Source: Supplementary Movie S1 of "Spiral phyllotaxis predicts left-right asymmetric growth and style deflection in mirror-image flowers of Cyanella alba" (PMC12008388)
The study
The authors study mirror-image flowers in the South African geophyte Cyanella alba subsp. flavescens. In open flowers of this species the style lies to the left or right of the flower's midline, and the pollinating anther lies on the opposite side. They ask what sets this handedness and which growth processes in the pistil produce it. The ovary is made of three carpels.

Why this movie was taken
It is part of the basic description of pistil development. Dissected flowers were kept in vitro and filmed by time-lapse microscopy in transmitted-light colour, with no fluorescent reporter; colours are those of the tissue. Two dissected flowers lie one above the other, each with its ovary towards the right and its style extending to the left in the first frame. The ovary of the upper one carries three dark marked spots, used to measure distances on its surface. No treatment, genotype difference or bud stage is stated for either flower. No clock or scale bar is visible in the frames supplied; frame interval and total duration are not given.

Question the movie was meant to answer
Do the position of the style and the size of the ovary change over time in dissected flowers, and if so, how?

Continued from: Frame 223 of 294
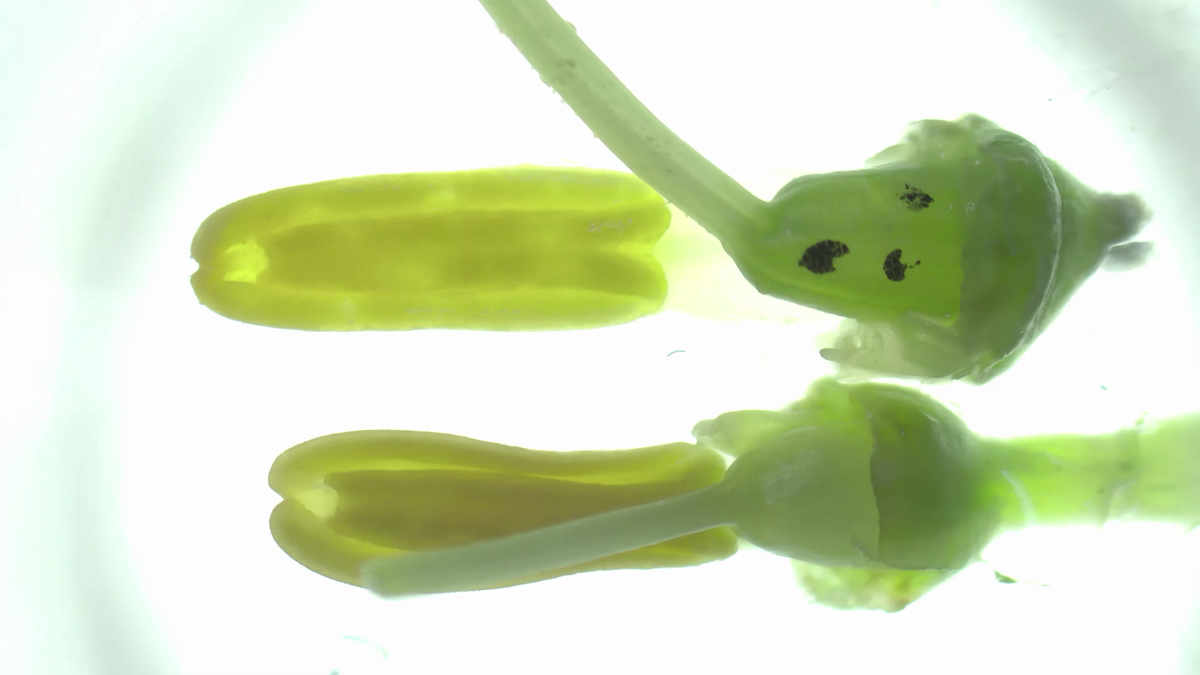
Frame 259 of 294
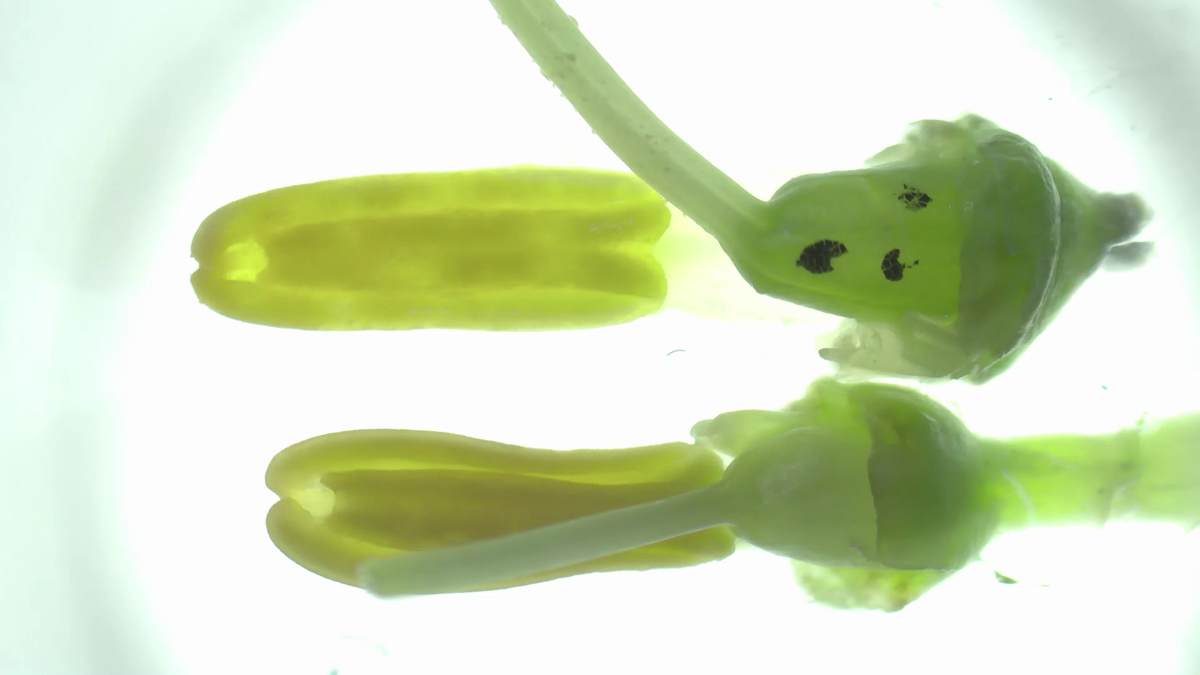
The upper style continues to bend slowly and is not coming to rest: its middle stretch turns outward by about 1.5 to 2 degrees and its visible distal part by up to about 2.5, slightly more than over the previous, equally long interval, while its base turns by less than 1. A weak growth difference between flanks, or slow water redistribution, therefore persists along the shaft. Its surface marks also sit about 1 percent farther apart, so a little overall elongation probably accompanies the bend.

The upper ovary's spots keep their spacing within about half a percent and their orientation. They creep very slightly toward the style, and the perianth stubs and flower base follow by about half as much. Any expansion basal to the spots is therefore tiny, and some of the shift is movement of the whole flower. The lower ovary, style and anther also edge forward together relative to their stalk, without visible bending, which fits slight settling or basal extension rather than style movement. The upper anther's darker patch does not pale further; it stands out a little less because the clearer tissue beside it dims slightly, so clearing appears to have stopped.

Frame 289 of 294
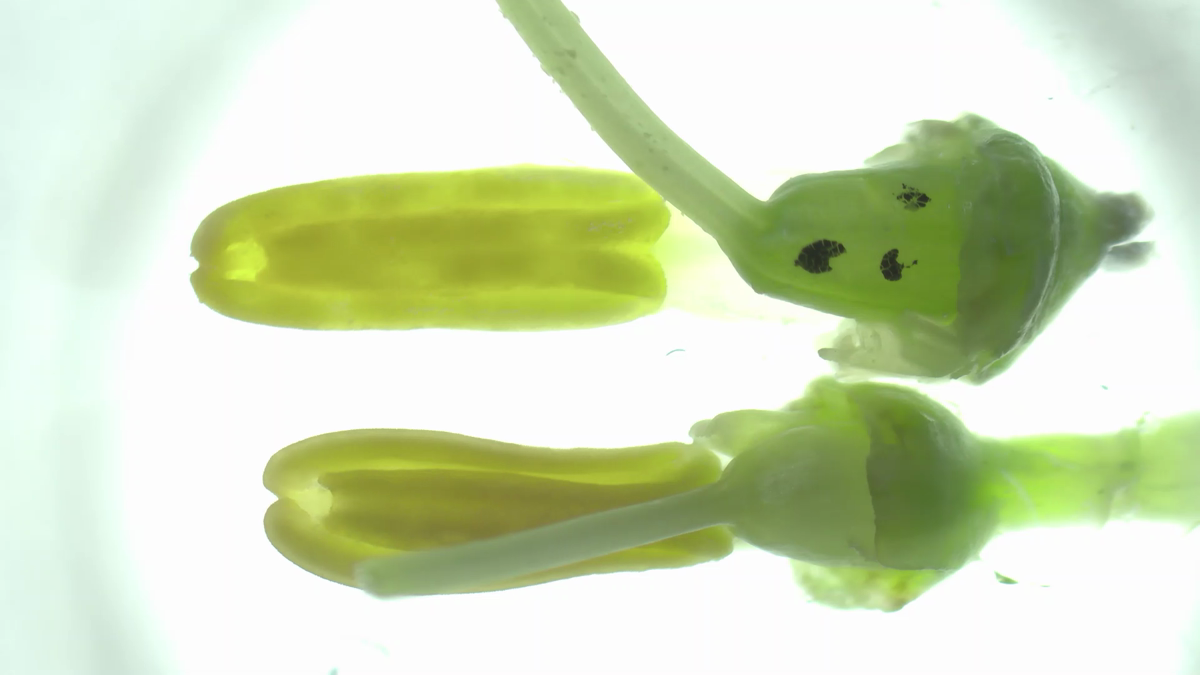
The upper style is still bending outward at about the same slow rate as before. Its middle and visible distal parts turn by about 1 to 1.5 degrees over this slightly shorter interval while the base turns by only about half a degree, so a small growth difference between flanks, or slow water redistribution, still acts along the shaft. The steady direction and pace over successive intervals argue against random drift and give no sign that the style has reached a final posture.

The upper ovary's three spots keep their spacing within about half a percent, so any lengthening or widening of the marked wall is at the limit of measurement. The spots again creep slightly toward the style, but the perianth stubs and flower base shift the same way, so most of this is probably the flower moving as a whole rather than expansion basal to the spots.

The lower anther, style and ovary again edge forward together by a similarly tiny amount, without the style changing angle, so settling or basal extension remains likelier than bending. The upper anther is essentially unchanged and keeps its darker patch, which suggests that its clearing has stopped while still uneven.

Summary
The pistil is one mechanical unit: three fused carpels carrying a style that can move only by unequal cell expansion or by being carried on a shifting ovary. In the upper flower the ovary, style and anther all expand at first (frames 1–37). The style starts alongside its anther, swings clear by frame 37 and takes its tip out of view by frame 79. By frame 115 its middle and visible distal parts have turned roughly 30 degrees and its base about half as much. Its surface marks move several percent farther apart, including those on the outer flank, so it elongates while it bends. Slightly greater turgor-driven expansion on the anther-facing flank is the likeliest cause; water loss on the outer flank does not fit the early, fastest phase. Bending continues more slowly through frame 181. A disturbance at frame 187 coincides with a further 7 to 9 degrees and extra elongation, probably growth during a filming pause, and afterwards the style creeps outward steadily through frame 289. The upper anther lengthens about a tenth in projection and turns translucent between frames 157 and 181. The lower style creeps by only 1 to 2 degrees away from its anther before the disturbance.

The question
Largely answered for one flower. Style position clearly changes, mainly before frame 115, by bending away from the anther; frames 1, 37, 79 and 115 show it. The marked ovary enlarges: by frame 37 its spots are about 5 percent farther apart lengthwise and 8 percent sideways, by frame 181 about 8 and 12 percent, and at the end about 10 and 15 percent. The ovary's outline widens too and fine cracks open in the ink, so rolling or tilting alone cannot explain it. The spot pattern turns only 1 to 3 degrees, so ovary rotation can account for little of the swing. Each picture is held for about six frames, and without a clock no absolute rates follow. One strongly moving flower cannot establish how handedness is set.

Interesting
First, the ovary's swelling is fastest in frames 1–19, before the style's fastest swing around frames 25–43. The swelling may be water uptake after dissection, or growth that loads the style base unevenly. I am confident of the order, not of the link; denser marks around all three carpels, filmed from two angles, would test it.

Second, the two anthers diverge. The upper one lengthens and then clears abruptly, while the lower stays opaque and narrows at mid-length between frames 1 and 169. This could reflect fluid entry in one and drying in the other. I am confident of the changes, less so of the cause; weighing, dye in the medium and sealed pores would test it.

Third, one style bends about fifty degrees in its middle while the other barely moves, suggesting a limited developmental window for bending. Confidence is low, because stage is unknown and damage or contact with the anther could hold the lower style. Filming staged flowers with anthers removed, with flank cell lengths measured before and after, would test both the window and differential expansion.

